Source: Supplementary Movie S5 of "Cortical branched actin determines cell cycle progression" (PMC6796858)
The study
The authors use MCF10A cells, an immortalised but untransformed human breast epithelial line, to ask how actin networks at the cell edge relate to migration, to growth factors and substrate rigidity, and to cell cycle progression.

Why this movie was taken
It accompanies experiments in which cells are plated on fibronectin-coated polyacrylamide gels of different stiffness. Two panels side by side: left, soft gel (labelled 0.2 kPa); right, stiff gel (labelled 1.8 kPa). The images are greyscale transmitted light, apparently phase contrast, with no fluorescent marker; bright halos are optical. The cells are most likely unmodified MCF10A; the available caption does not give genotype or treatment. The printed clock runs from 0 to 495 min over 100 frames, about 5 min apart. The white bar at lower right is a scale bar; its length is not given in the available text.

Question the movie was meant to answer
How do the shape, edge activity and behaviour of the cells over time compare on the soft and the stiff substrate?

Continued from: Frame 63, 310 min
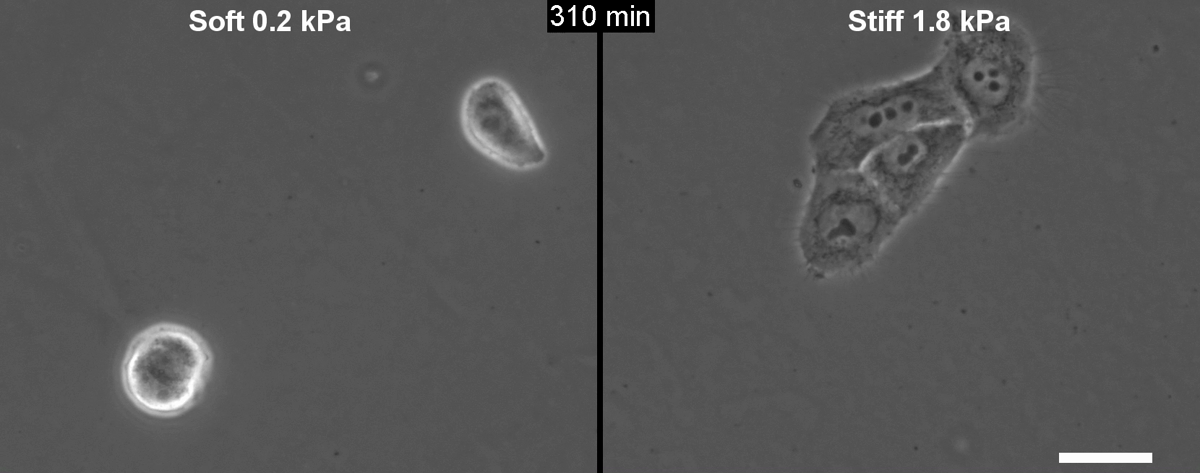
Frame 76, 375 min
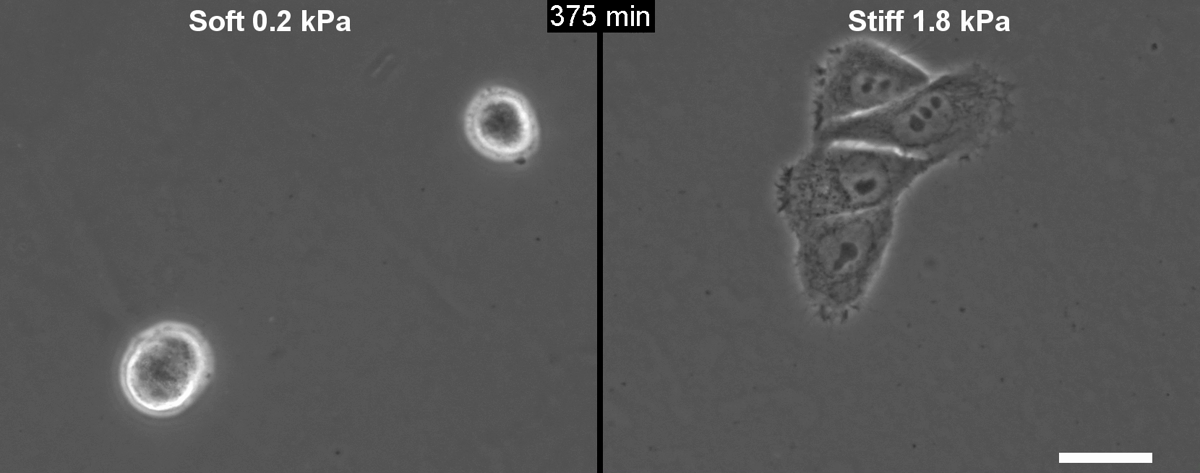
The stiff-gel cells complete a neighbour exchange. The inner daughter wedges right through the cluster: the middle cell still sends a thin strip round its outer edge toward the lower cell at 340 to 350 min, and by 355 min the inner daughter reaches the opposite free side and separates the two. There it builds dense ruffles and a broad front by 375 min, probably through renewed Rac-Arp2/3 activity at newly exposed membrane. The middle cell moves the other way: its nucleus shifts, it pushes between the sisters, and it opens its own ruffled front on open gel. The outer daughter reverses past it, ruffling on its new leading side while its old side becomes smooth and bright. Neighbours thus slide past one another in opposite directions. The seams along the middle cell brighten and thicken by 375 min, suggesting taller or partly parting edges under strain, though all four cells stay joined.

On the soft gel, the single cell keeps its teardrop until about 355 min, then rounds within 20 min, leaving a dark speck at the former tip. This could be another failed polarisation or early mitotic rounding. The compact mass barely changes.

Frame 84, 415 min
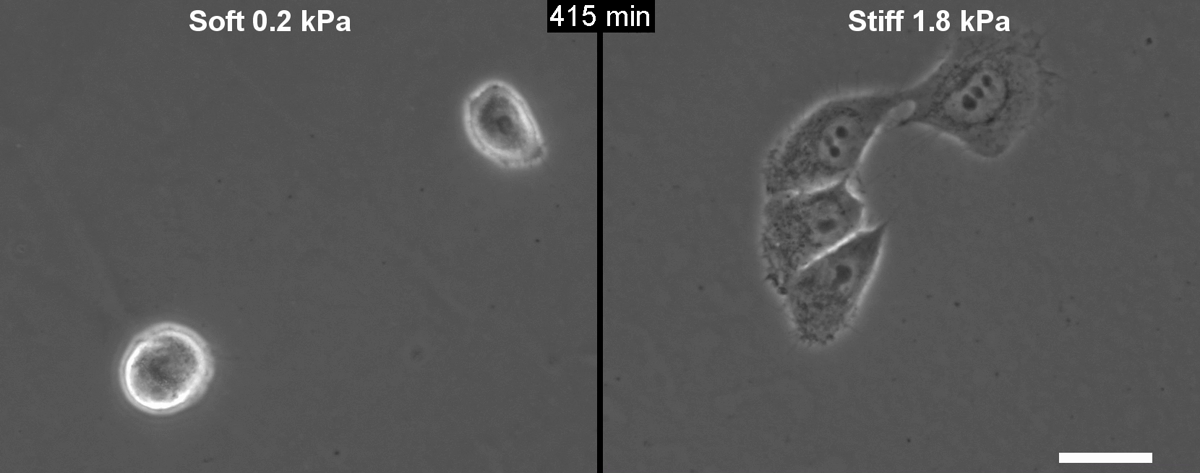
The stiff-gel cells now pull hard enough against one another to break a contact. The middle cell drives a broad, ruffled lamella into open gel, its nucleus following, and withdraws its tail from between the sisters, which rejoin by about 400 min. The sisters keep their ruffles on the opposite side. The inner daughter's tip still reaches the middle cell at 400 min, but by 410 min it has let go and recoiled into a blunt, bright rear, with a fine strand nearby that may be a retraction fibre. Release this abrupt suggests stored actomyosin tension, and supports parting under strain for the seams that brightened earlier. Only a narrow neck to the outer daughter still holds the middle cell. Smooth, pale bulges along the strained edges may be blebs, where pressure lifts membrane off the cortex.

On the soft gel, the single cell regrows its tip by 395 min, rounds, then re-extends on the same side by 415 min. Mitotic rounding is therefore unlikely; polarity keeps failing without travel. The compact mass stays round.

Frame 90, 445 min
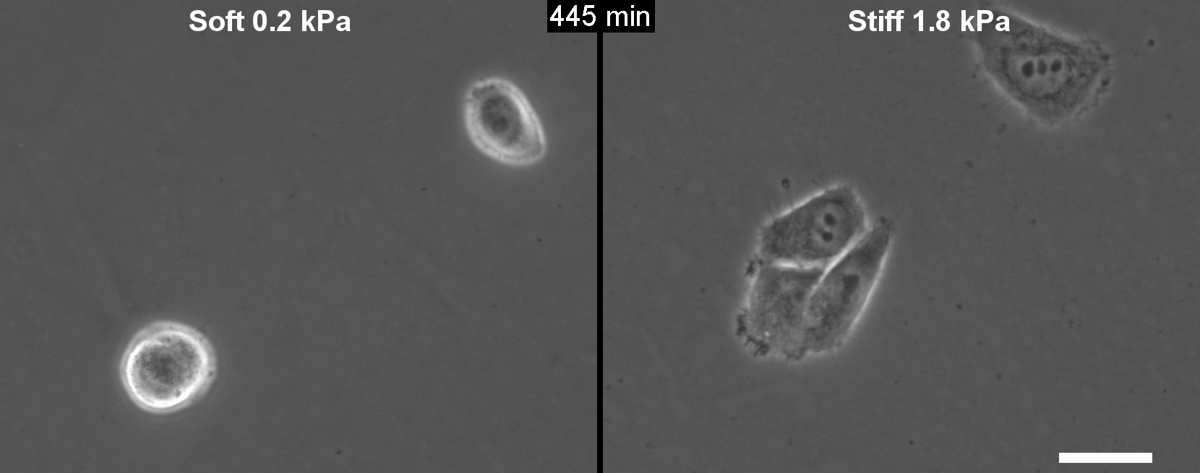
The middle cell breaks free of the stiff-gel group, completing the separation that began when it lost the inner daughter. Its last neck to the outer daughter thins to a strand by 425 min and parts by 430 min, leaving a tail on the middle cell that is gone by 435 min. Traction from its ruffled front probably exceeded what the remaining junction could hold. It then moves on alone, still spread, so migration here does not depend on neighbours.

Released from that pull, the outer daughter shortens toward its sister, trailing retraction fibres, probably through actomyosin contraction. From 425 min it extends a thin sheet past the inner daughter's end and reaches the lower cell, building a new seam by 445 min. The lower cell slides alongside with a ruffled tip, compacting the trio, while the inner daughter keeps dense ruffles on its free side. The pale bulges vanish by 420 min, consistent with blebs retracting.

On the soft gel, the single cell holds its blunt teardrop without travelling, and the compact mass is unchanged.

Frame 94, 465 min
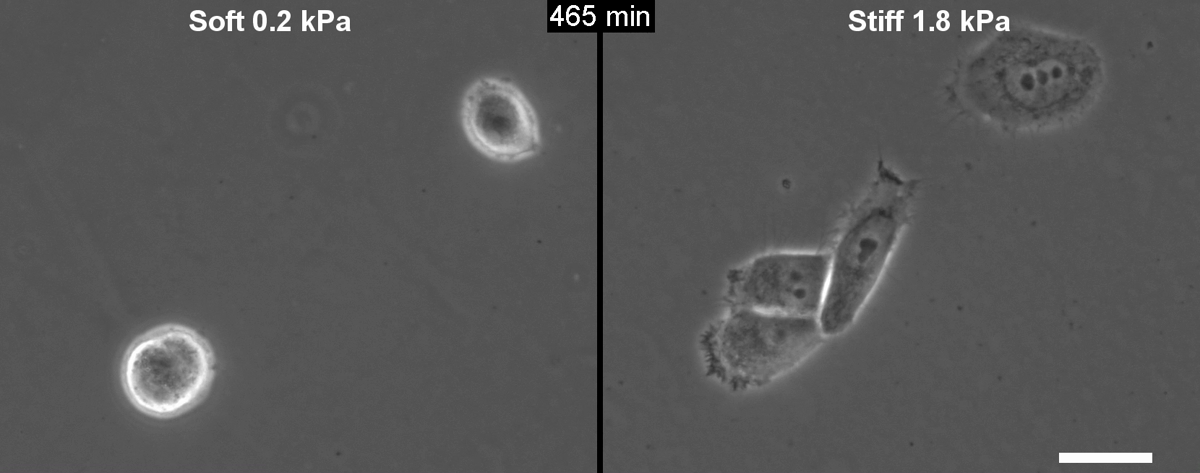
The trio on the stiff gel is now pulled apart along one axis, because the lower cell and the inner daughter drive fronts in opposite directions. The lower cell, almost stationary for most of the movie, becomes a fast migrator: its ruffled tip extends into a thin, spiked lamella, its nucleus follows, and its rear rounds and draws up, as expected if actin assembly in front is coupled to myosin-driven retraction behind. Its long contact with the inner daughter shrinks to a corner by 465 min, while its seam with the outer daughter swings round and brightens, suggesting strain or steeper edges. The inner daughter gathers its ruffles at its far end and smooths its flank. The outer daughter follows it, leaving fine retraction fibres behind.

The freed middle cell pauses: it broadens into an oval with spikes facing the trio, but its nucleus hardly moves, so its directed migration was brief.

On the soft gel, the single cell rounds from 450 to 460 min, then regrows its tip on the same side without travelling. The compact mass is unchanged.

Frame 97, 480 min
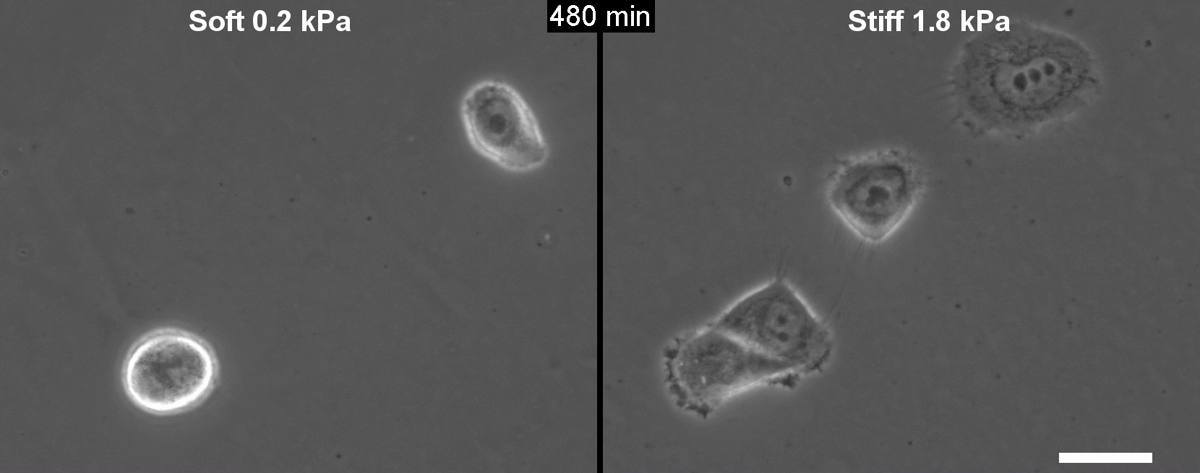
The lower cell tears free of the sisters on the stiff gel, a second separation under tension. Its bright seam with the outer daughter opens into a wide band by 470 min, leaving contact at the ends; by 475 min only a narrow tail holds, and by 480 min this has parted. Fine strands still span the gap, probably retraction fibres. The front barely advances while the rear snaps forward, so the cell shortens into a compact shape, as expected when stored actomyosin tension outlasts the last junction. Its dense front ruffles give way to a finely spiked margin.

The sisters stay joined. Ruffles appear by the loosening contact from 470 min, and by 480 min the outer daughter has a ruffled front at its exposed corner and smooth edges elsewhere, probably Rac-Arp2/3 activity at freed membrane. The middle cell stays spread without travelling.

On the soft gel, the single cell re-extends its tip on the same side, its nucleus clearer. The compact mass loses the notch in its outline, and its long axis swings by about 30 degrees while it stays in place, so these cells still turn or reshape without gaining ground.

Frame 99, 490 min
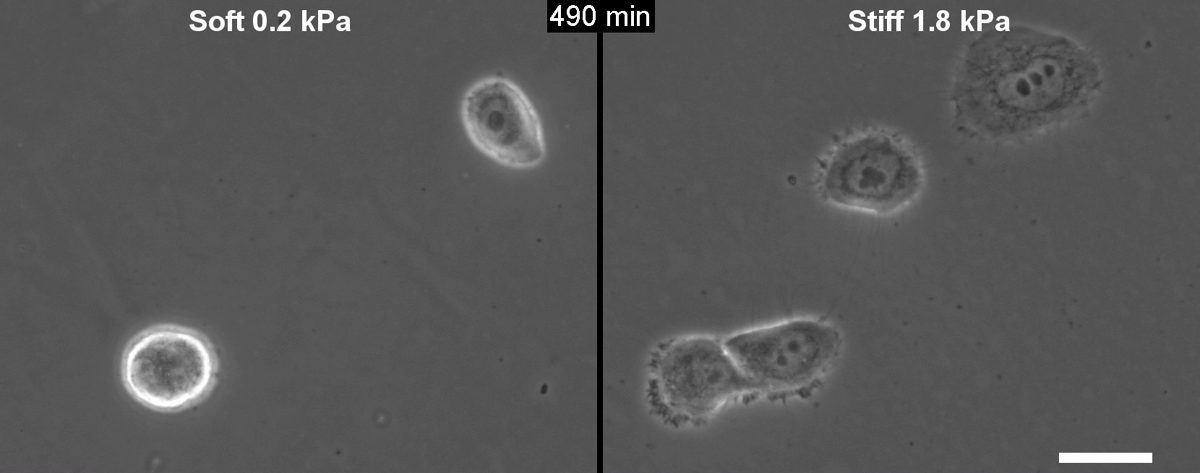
The lower cell on the stiff gel keeps its polarity after the tear, and the torn side remains its rear. Its pointed rear relaxes into a shallow, smooth curve by 485 min, with retraction fibres left behind it, probably as residual actomyosin tension draws it in. Its nucleus continues away from the sisters but more slowly than during the break, and ruffles and spikes spread around the margin away from them, so the front broadens rather than starting anew.

The outer daughter's drawn-out corner also collapses, leaving fine fibres over the gap. It lengthens away from its sister while ruffles spread along its flank opposite the tear, the direction in which its nucleus was already moving, and the inner daughter keeps its front at the far end. Their seam shortens to little more than half and a notch deepens beside it, so the sisters are probably pulling on their own junction, though it still holds. The middle cell stays spread, losing some of its long spikes, with little travel.

On the soft gel, the single cell keeps its teardrop without travelling, and the compact mass turns its long axis slightly further in place.

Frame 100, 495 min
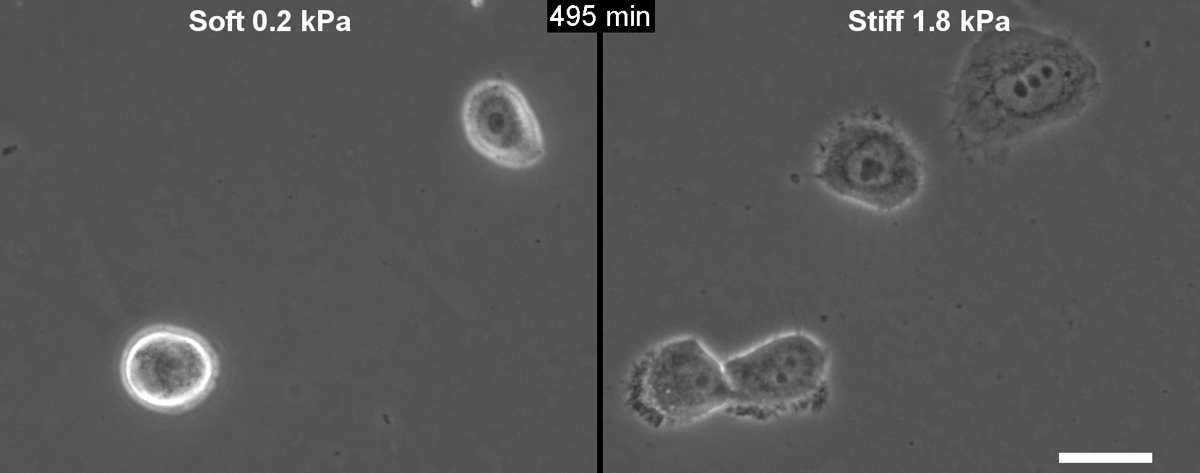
The sisters on the stiff gel pull harder on the junction that still joins them, because each now advances along a different axis. The inner daughter pushes its densely ruffled front farther out and its nucleus follows. The outer daughter moves sideways toward its ruffled flank: its nucleus shifts that way, ruffles thicken there and at the adjoining corner, and its smooth opposite edge withdraws from retraction fibres. The notch opens into a wide V and the waist narrows, but the seam holds, probably through cadherin contacts loaded by actomyosin tension.

The lower cell keeps travelling away, its nucleus following its spiked front. The middle cell's nucleus stays put while it extends a ragged, thin margin on the side facing the lower cell.

On the soft gel, the single cell holds its blunt teardrop. The mass stays compact, and its long axis has now swung nearly 50 degrees since 465 min without displacement. Throughout, these cells protruded and turned but rarely spread or travelled, so weak traction probably limits them more than absent actin activity, though few cells were followed.

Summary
MCF10A cells protrude with actin and contract with myosin, but net spreading needs adhesions that resist the pull. On the stiff gel, joined cells ruffled and changed polarity. One rounded from 30 min, cleaved by 55 min, and its daughters flattened by 65 min. Both rebuilt ruffled fronts by about 115 min. The cells then exchanged neighbours (245 to 375 min) and pulled their contacts apart: the middle cell broke free at 430 min and the lower cell at 480 min. By 495 min the sisters advanced along different axes, still joined.

On the soft gel, a pair rotated, and one member probably divided by about 40 min. The resulting three bodies stayed tall and made brief ruffles. Between 110 and 115 min they became two, with the bright-rimmed area down by a quarter; the third never reappeared and had probably detached. The remaining compact mass stayed in place for the rest of the movie, turning its long axis by nearly 50 degrees in the last half hour. The single cell alternated between oval or rounded forms and a teardrop, with almost no travel. Weak traction is my inference for this contrast; adhesion and force were not measured.

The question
The movie partly answers it. For these cells the contrast is clear: stiff-gel cells are flat, with broad ruffled fronts that turn over, relocate and carry nuclei forward (180, 415 and 495 min), whereas soft-gel cells stay compact and bright-rimmed with small, transient protrusions and little displacement (0, 180 and 495 min). Other work also found that very soft gels (0.7 kPa) prevent MCF10A-derived cells from spreading and forming retraction fibres (PMC7614879). At 55 min, division is evident on the stiff gel and likely on the soft gel, so mitosis does not distinguish them. Stiff-gel daughters flattened within about ten minutes of that frame; soft-gel daughters had not by 105 min. One field per gel, few cells and different starting groups prevent generalisation. Cell cycle entry and molecular cause remain unanswered.

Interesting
First, the soft-gel single cell repeatedly regrows its tip on the same side. A surviving adhesion or stable polarity cue could provide memory. The recurrence is clear in this one cell; the cause is a guess. Imaging paxillin and a Rac biosensor, then locally ablating the tip's adhesion, would test it.

Second, the lower cell's front-rear axis survives junction rupture. Its ruffled tip and advancing nucleus are already clear from 450 to 465 min; after the break at 480 min the torn side stays the rear, the front broadens, and the nucleus continues at about half its speed during the break. Polarity therefore probably helped to break the junction rather than arising from it. The order is clear in this one cell; the cause is a guess. Laser-cutting junctions in polarised and unpolarised pairs, with E-cadherin and myosin reporters, would test it.

Third, one soft-gel cell disappears between 110 and 115 min, after out-of-focus contours appear over the group at 105 min. Poor adhesion could let a cell lift off, but the soft field also shifts and changes brightness at the moment of loss, so a disturbance may have helped, and tight stacking or engulfment is not excluded. Three-dimensional imaging with membrane and nuclear labels would show where the cell goes; repeating it under gentle, measured flow on both gels would compare how firmly cells hold.

